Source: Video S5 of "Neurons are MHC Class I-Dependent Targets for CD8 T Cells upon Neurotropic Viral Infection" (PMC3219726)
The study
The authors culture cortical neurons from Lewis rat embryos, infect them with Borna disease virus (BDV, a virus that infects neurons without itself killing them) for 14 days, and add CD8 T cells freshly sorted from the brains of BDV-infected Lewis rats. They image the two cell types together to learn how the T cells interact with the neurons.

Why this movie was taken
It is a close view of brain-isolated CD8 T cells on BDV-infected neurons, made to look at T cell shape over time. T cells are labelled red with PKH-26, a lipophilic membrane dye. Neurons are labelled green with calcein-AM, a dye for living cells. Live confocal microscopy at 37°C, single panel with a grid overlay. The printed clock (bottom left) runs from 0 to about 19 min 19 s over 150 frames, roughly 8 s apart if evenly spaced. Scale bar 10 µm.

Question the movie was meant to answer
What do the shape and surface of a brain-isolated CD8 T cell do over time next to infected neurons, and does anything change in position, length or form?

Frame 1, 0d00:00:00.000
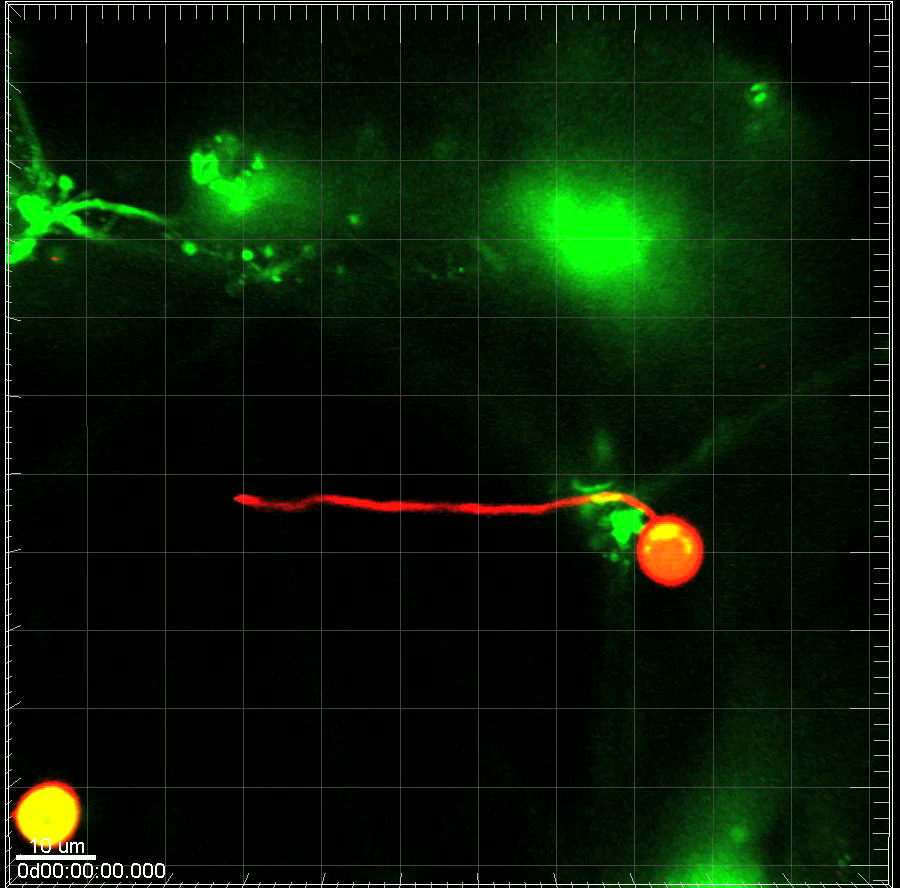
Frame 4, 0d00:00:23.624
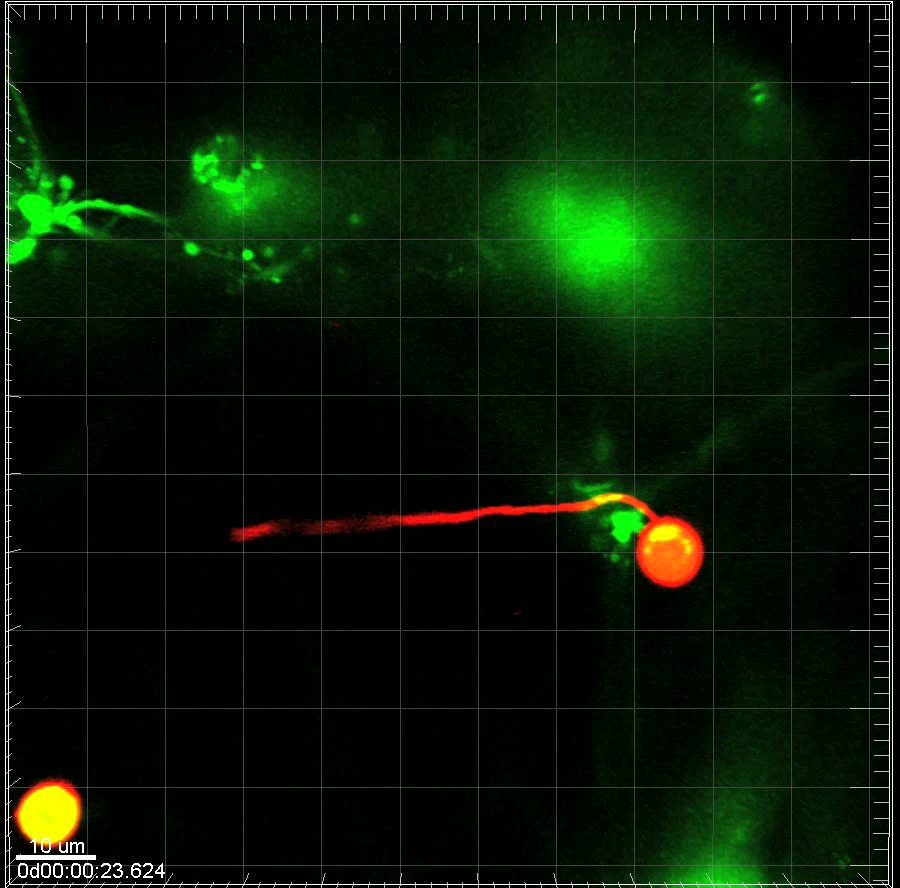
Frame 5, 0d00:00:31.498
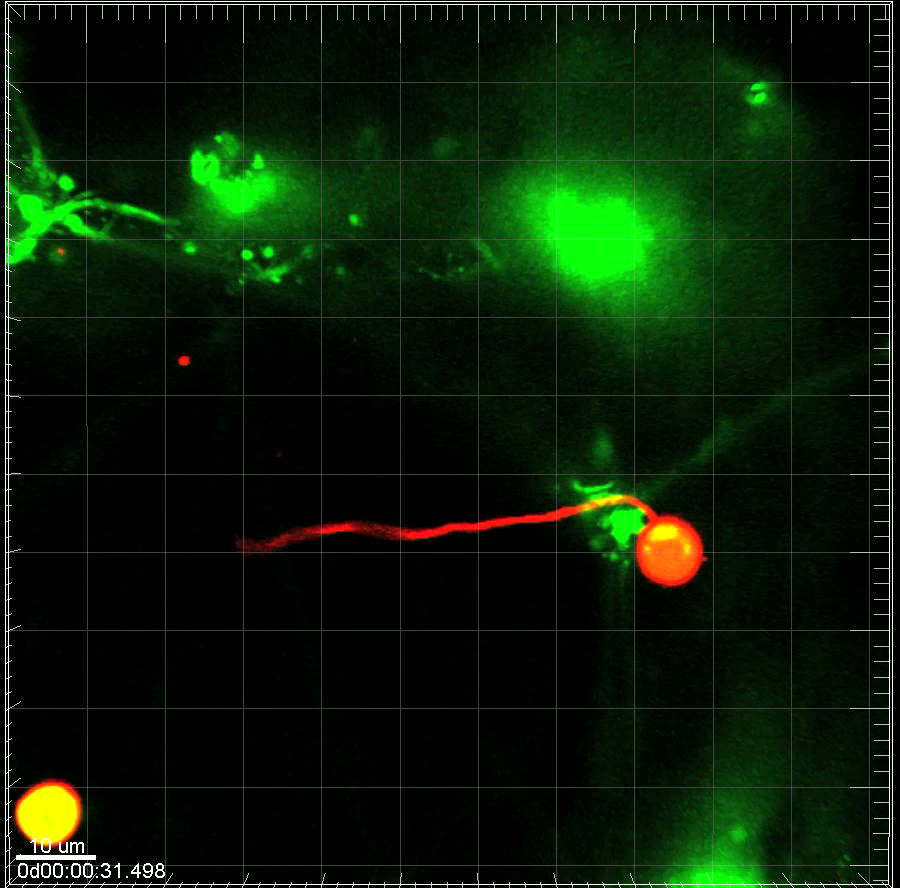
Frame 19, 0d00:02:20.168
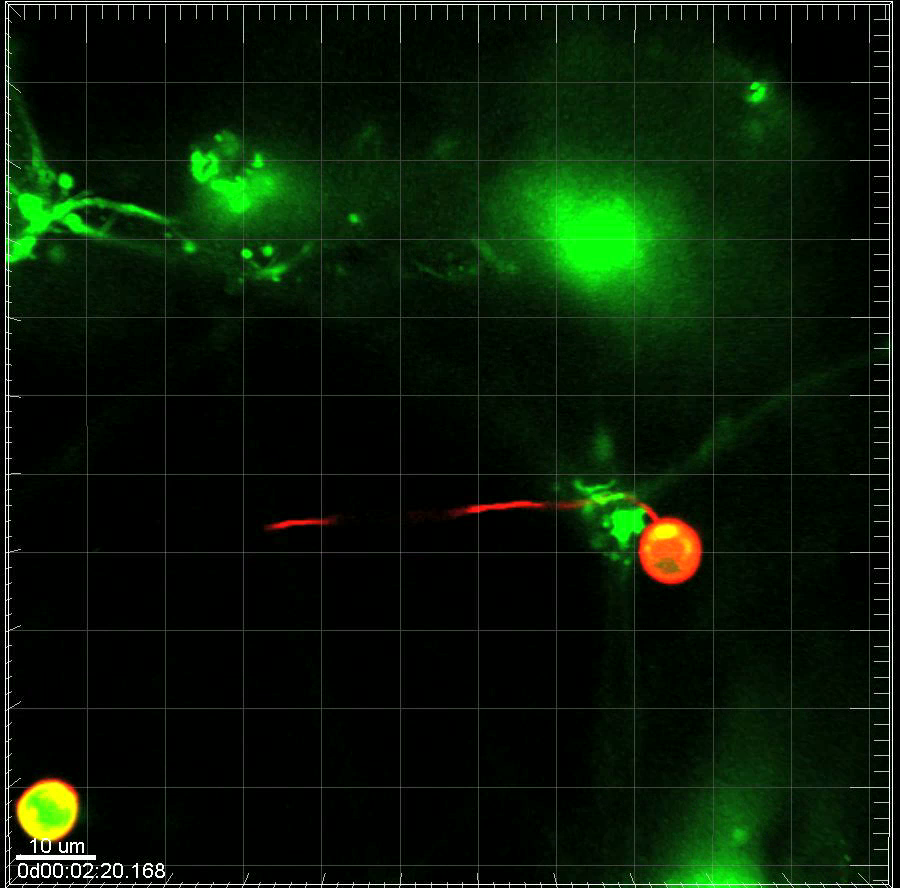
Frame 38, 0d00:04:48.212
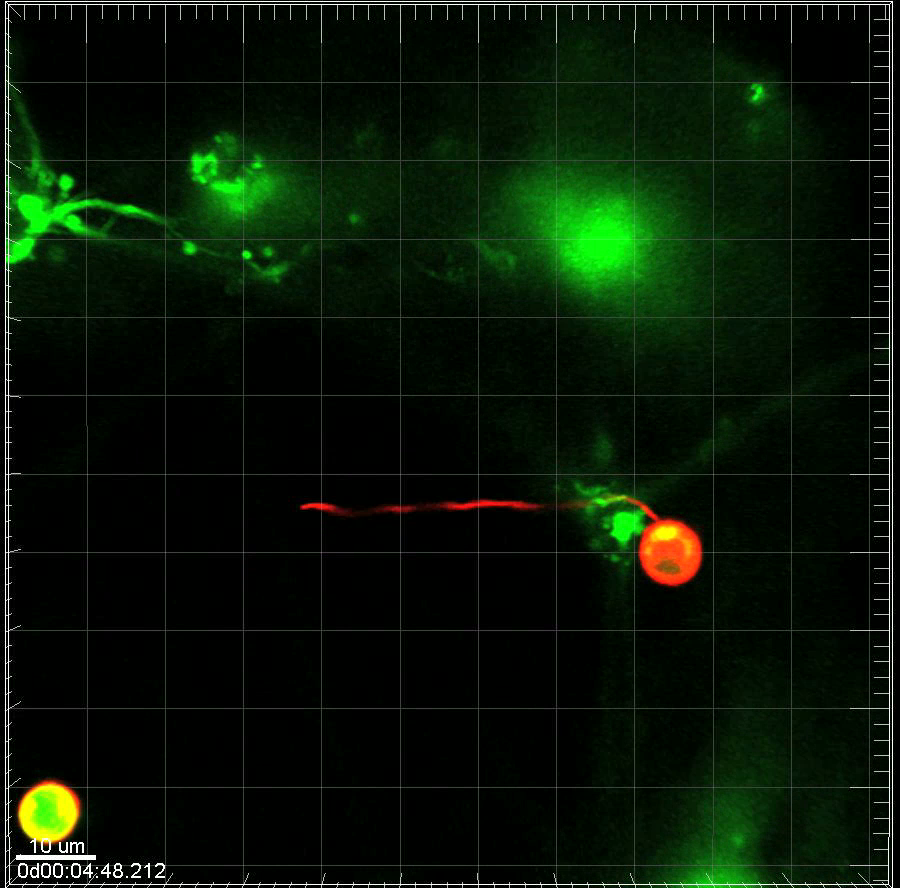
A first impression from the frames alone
A round, stationary CD8 T cell carries one very long, unbranched, flexible process with an apparently free tip. The frames show a PKH-labelled strand about 54 µm long at the start, roughly six body diameters. It arises from a body with no leading edge or uropod. The strand bends, sways and pitches through depth, so its far end is probably unattached. Usual T cell protrusions such as microvilli or uropods are far shorter, and tethers or nanotubes normally span two anchors. A single long free process on a non-migrating, brain-isolated CD8 T cell is not explained by the background. It could be a long-range sensing filament, a released nanotube, or a flow-drawn tether that has lost its anchor. Its formation was not filmed.

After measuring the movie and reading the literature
Long T-cell thread shortens, then snaps back
One round T cell beside a virus-infected neuron carries a roughly 50 µm membrane thread with an apparently free end, which shortens for 16 minutes and then snaps back into the cell within about half a minute; it points roughly the way loose cells drift, but whether drift causes this was not tested.

What could not be tested comes first: there is no still-medium control, no depth stack, no actin label, and the thread's formation was not filmed. Its cause is inference.

The first reader's description holds for this one cell. A round CD8 T cell beside a beaded neuronal junction carries a single red thread, about 52-54 µm at the start. The body shifts by about a micrometre at most while the thread sways over 35 degrees; its tip moves by a median of 1.6 µm and up to 6.3 µm between frames. Parts fade and return as they cross the focal plane. A free or weakly held tip is the best reading.

Two more features belong to it. Its in-plane length falls by about 1.7 µm/min to 25-28 µm, though not evenly: frames 101-110 reach only 23 µm and later frames 28 µm, so tilt out of focus, or some regrowth, is mixed in. Then, once, between frames 122 and 123, the path drops from 28 to 11 µm, a bulb forms on the tip, and within about half a minute only a bud remains. Green focus is steady at that step. The body takes the thread back, so it is not stuck debris.

Does drift orient it? In 2 of 2 cells with long threads the heading is compatible with nearby loose cells: a doublet in frames 90-93 here, and a rolling cell in S4 at 106-123 degrees against threads at 109-116. In S1 moving dots share a direction in 2 of 5 time windows. Much speaks against a firm claim. Drift here could be read at only two moments, and one doublet position was judged by eye. Speck linking had no power, and in S4 gave 74 degrees, no different from time-shuffled pairs. S4 also has thread ends that bend aside, a stub that does not point downstream, and a late turn to 131 degrees with nothing left to compare. I put drift as a contributor at 60%, as the maker of the thread at 30%.

The finding is in the source paper, which names these TCEP, gives 50 µm average and 270 µm maximum length, on brain-derived and never lymph-node cells, and uses this movie to show rapid retraction. Figures 2, 3 and 4 do not plot them; a word search found no mention of drift. Free leukocyte threads lying along streamlines are known from neutrophils, and tether retraction is reviewed in a check. What is left is a weak hint about orientation, from two cells. Imposed flow against still medium would decide it.

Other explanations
1. Actively extended sensing filament (source's leaning): for, reported on brain-derived and never on lymph-node cells; possible in-plane regain at frames 110-112; against, no clear net growth seen. About 35% as the main account. 2. Tip fixed to an unlabelled neurite or substrate: for, no depth stack, and a lasting bend near (525,465) in frames 111-122; against, tip swings 35 degrees, steps up to 6 µm in 8 s and creeps in. About 10-15%; brief contact near the bend is possible. 3. Nanotube or tether whose partner was lost before filming: fits free tip and recoil with bulb; no partner seen; untested; overlaps with the best explanation. 4. Debris or dead-cell remnant: against, continuous with and taken back into the body; under 3%. 5. Focus or bleaching faking the shortening: cannot make the collapse (green proxy flat), may account for part of the slow fall and of the dip at frames 100-110; green falls by about half through the movie. About 15% for the slow part.

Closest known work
Nearest: the source, PMC3219726 (opened): same process, length, dynamics and rapid retraction; left over are only the measured slow shortening, tip bulb and possible drift alignment. Next: PMC4928115 (opened, passages): neutrophil tethers 2-30 µm; after breaking, slings downstream align with streamlines; differs in cell type, high imposed shear and time scale. PMC8230032 (opened, passages): even long tethers retract given time. PMC10032539 (opened, passages): flow-drawn nanotubules on an attached parasite, up to about 100 µm. McDole et al. (ref 34, origin of the name TCEP): not in the open collection, not read; it may already describe free tips or shortening.

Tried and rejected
Earlier draft claims narrowed: drift direction and strand direction 'agree' is now 'compatible'; 'only shortens, never grows' dropped because in-plane length rose from 22.8 to 28.4 µm after frame 110; body stillness restated with the vertical shift. Focus as cause of the collapse rejected. Debris rejected. Doublet mistaken for strand in frames 90-93 excluded by viewing. Per-frame tip distance rejected as length because of defocus dips (frames 85, 86, 100). Speck linking as a drift test: no power in either movie, links no better than time-shuffled ones in S4. S6, S7, S8 not usable as negatives. S2 and S3 not opened (limit of five). Guessed id for McDole et al. not in the collection.

